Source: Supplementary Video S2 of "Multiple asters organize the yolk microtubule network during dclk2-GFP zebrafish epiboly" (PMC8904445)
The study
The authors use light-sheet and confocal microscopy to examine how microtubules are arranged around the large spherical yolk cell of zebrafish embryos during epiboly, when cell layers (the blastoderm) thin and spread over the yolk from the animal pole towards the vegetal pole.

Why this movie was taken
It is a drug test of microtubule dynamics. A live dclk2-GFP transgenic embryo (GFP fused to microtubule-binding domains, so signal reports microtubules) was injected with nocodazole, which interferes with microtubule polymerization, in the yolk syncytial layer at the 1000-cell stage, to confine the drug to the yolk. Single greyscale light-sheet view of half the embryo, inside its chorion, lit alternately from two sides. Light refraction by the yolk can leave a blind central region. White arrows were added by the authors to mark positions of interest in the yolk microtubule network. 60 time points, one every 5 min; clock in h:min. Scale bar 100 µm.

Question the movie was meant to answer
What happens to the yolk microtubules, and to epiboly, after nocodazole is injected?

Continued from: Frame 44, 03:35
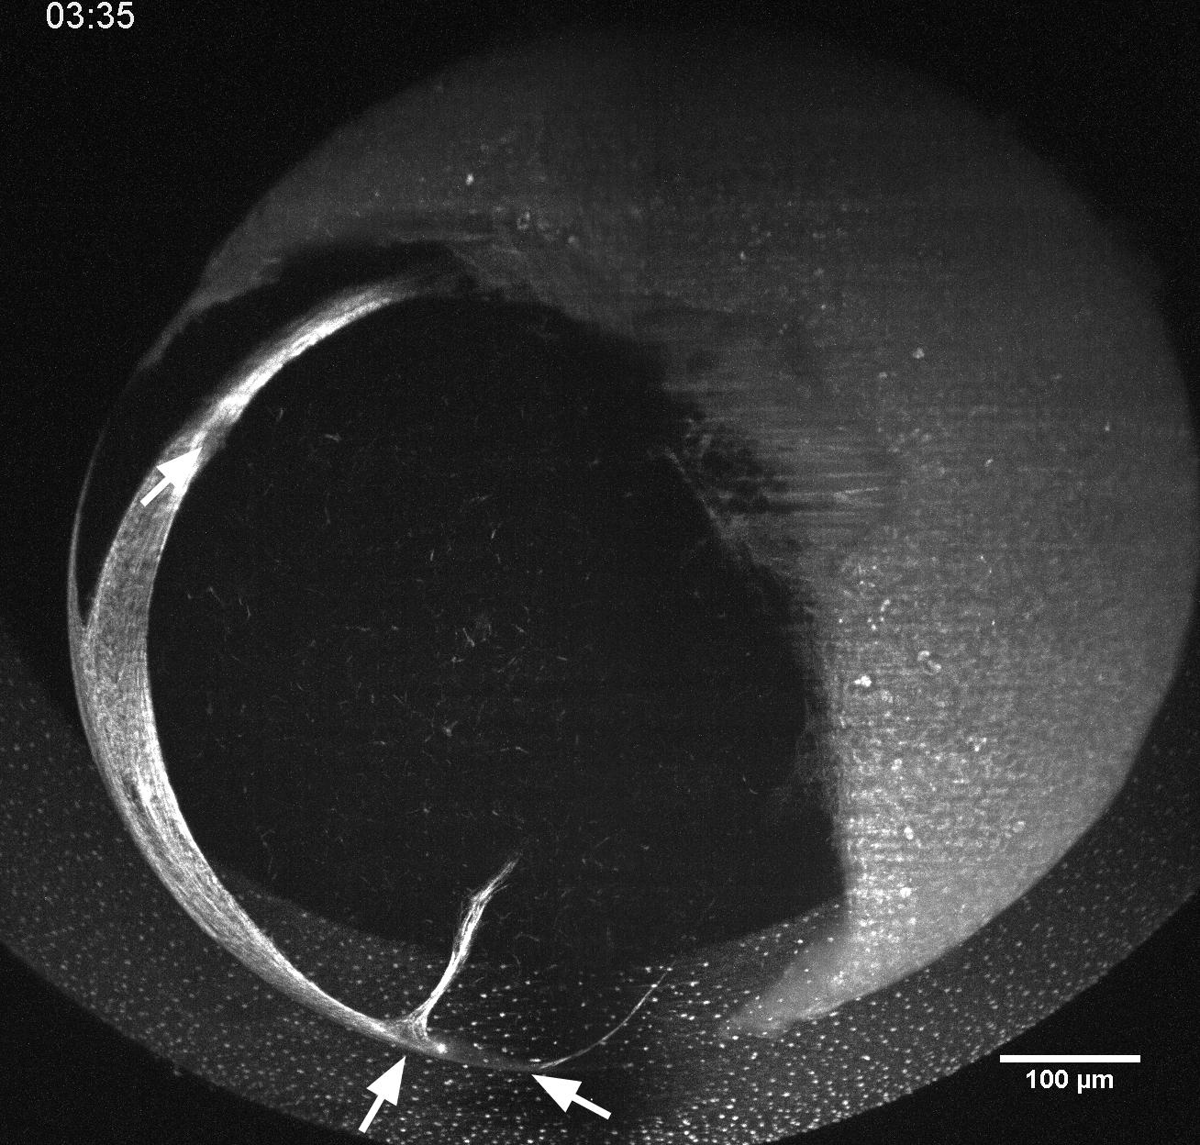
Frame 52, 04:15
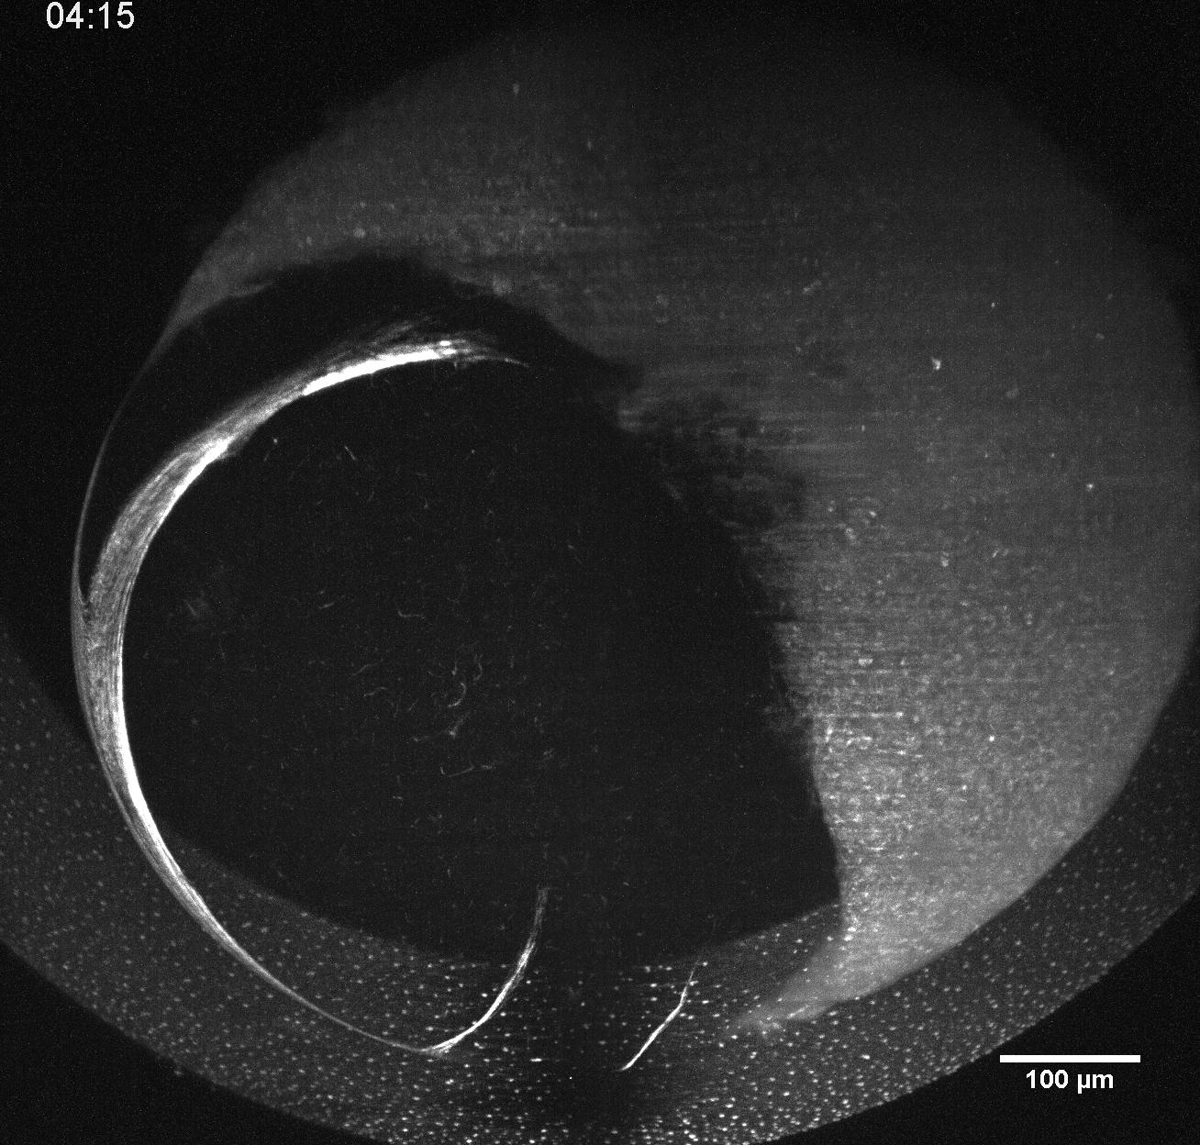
The surviving yolk array has lost its last prominent link to the blastoderm margin. The ribbon's dim outer end, still close to the margin at 03:50, was clearly separate by 04:00 and now lies about 30–40 µm away. As it separated, the end brightened along its inner edge, then loose strands splayed outward. This fits continued bundling of remaining microtubules with loss of lateral hold; depolymerization probably broke the weakest links, though rotation adds to the opening.

The ribbon thinned to a thread near the far-flank stub, whose splayed foot became a smooth bend; with it went the last arrowed aster that could still be recognized. The stub kept its length, about 140 µm, so its earlier shortening did not continue. The vegetal strand now looks isolated, but its base may have turned behind the limb.

The facing margin moved only about 15–20 µm while the short filaments of the cleared cortex drifted a few micrometres the same way, so it gained perhaps 10–15 µm over the yolk. The margin's tilt-corrected level did not measurably change from 03:35, so epiboly has nearly stalled with about a fifth to a quarter of the axis uncovered.

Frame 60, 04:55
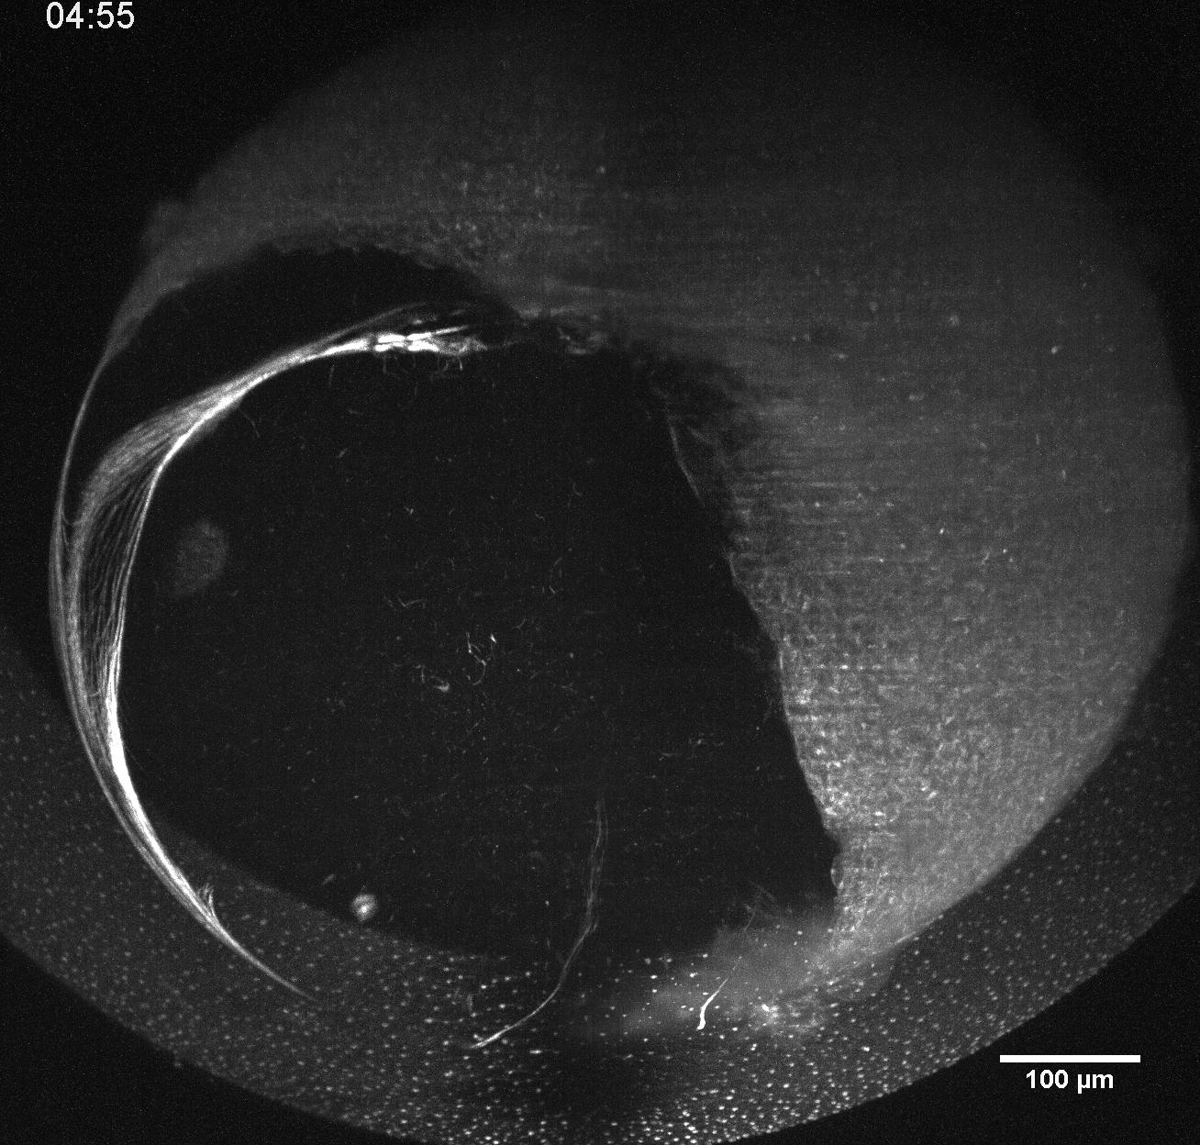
The blastoderm is probably still creeping over yolk that has lost most of its nearby microtubules. The short filaments of the cleared cortex turned back toward the margin while the facing margin moved the other way, closing the distance by roughly 15–30 µm in 40 minutes; rigid rotation cannot make them converge. The blastoderm edge also extended along both limbs (roughly 50 µm on the animal side, and a hazier 100 µm at the far limb), but the same turn would carry more of it into view, so that part is weaker evidence. Near the ribbon's end the margin has almost reached the surviving microtubules. Overall coverage stays near 79% of the animal–vegetal axis, scarcely more than at 03:35, so progress is slow.

The thread joining the ribbon to the far-flank stub parted by 04:30. The stub then dimmed and loosened into faint strands, and the vegetal strand shortened, though blastoderm haze may hide part of it. The ribbon's margin-side end broke into bright clumps, while its broad part opened into separate parallel filaments behind a straighter inner edge, suggesting uneven bundling under tension, with rotation perhaps exposing more of its face.

A faint disc about 40 µm across gathered in cleared yolk; its identity is uncertain.

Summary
In wild-type zebrafish the yolk cell's microtubules run from its yolk syncytial layer (YSL) toward the vegetal pole while the blastoderm spreads over it; in this dclk2-GFP line they also group into asters, which the arrows mark. With nocodazole in the YSL, the array was almost absent beside much of the margin at 00:00, while a dense vegetal meshwork with asters and rounded gaps survived. Asters kept forming and remodelling around filament-poor centres until about 01:45. The gaps enlarged, straps linking the meshwork to the margin thinned to threads between 01:00 and 01:35, and by 01:45 the largest gaps had merged, although faint links lasted past 02:00. The straps tapered without snapping back far, as expected if polymer was lost within cortex that still held the remainder. From about 02:15 the survivors also bundled: meshwork became a ribbon by 02:55, the asters lost their form, and the ribbon separated from the margin by about 04:00. Meanwhile the blastoderm advanced from about 50% to 78% of the animal–vegetal axis by 03:35, then nearly stalled.

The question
Partly answered. The yolk microtubules are progressively lost and the remainder is gathered into bundles; 00:00, 01:00, 01:45, 02:55 and 04:55 show this clearly, although rotation alters apparent gap sizes. Nocodazole did not abolish the asters. The drug's role is inferred: the movie has no vehicle-injected embryo and starts with gaps present, and untreated embryos of the same line (Videos S3 and S7) also show asters, filament-poor bands and gaps, though not such complete loss. Epiboly was not arrested: a rounded yolk body was overrun between 00:25 and 01:10, and the margin's tilt-corrected level rose from about 50% to nearly 70% by 01:45 and 78% by 03:35 (uncertain by several percent). It gained only a point or so by 04:55, leaving a wide expanse uncovered. One untreated embryo (Video S7) went from about 76% to 95% in three hours, another (Video S3) took about eight hours from 60% to 94%. With such variation a delay due to the drug is not established; the late slowing is suggestive, and drugs that disturb yolk microtubules are known to delay epiboly moderately (PMC12912265).

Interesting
First, asters form and remodel in a yolk containing nocodazole. At about 01:00 filaments converged into a new aster within 15 minutes; its centre blurred by 01:10 and cleared again by 01:35. I am confident of the behaviour, but not whether polymer is resistant or the dose too low locally. The reporter's doublecortin-type domains might stabilize it. A dose series with EB3 comet imaging, and tubulin staining in non-transgenic embryos, would tell.

Second, surviving microtubules align along gap edges and condense into cables, which suggests that contractile yolk cortex gathers a weakened network. I am fairly confident of the bundling, but not of its cause; bright edge bundles also form in the untreated embryo of Video S3. Co-imaging actin and myosin, laser cuts and local myosin inhibition, with and without nocodazole, could test it.

Third, the margin nearly stops after 03:35, about when the ribbon parts from it. I am moderately sure of the slowing, but the order of events does not show that lost links caused it. Vehicle-injected siblings imaged from several sides would give a reliable rate.

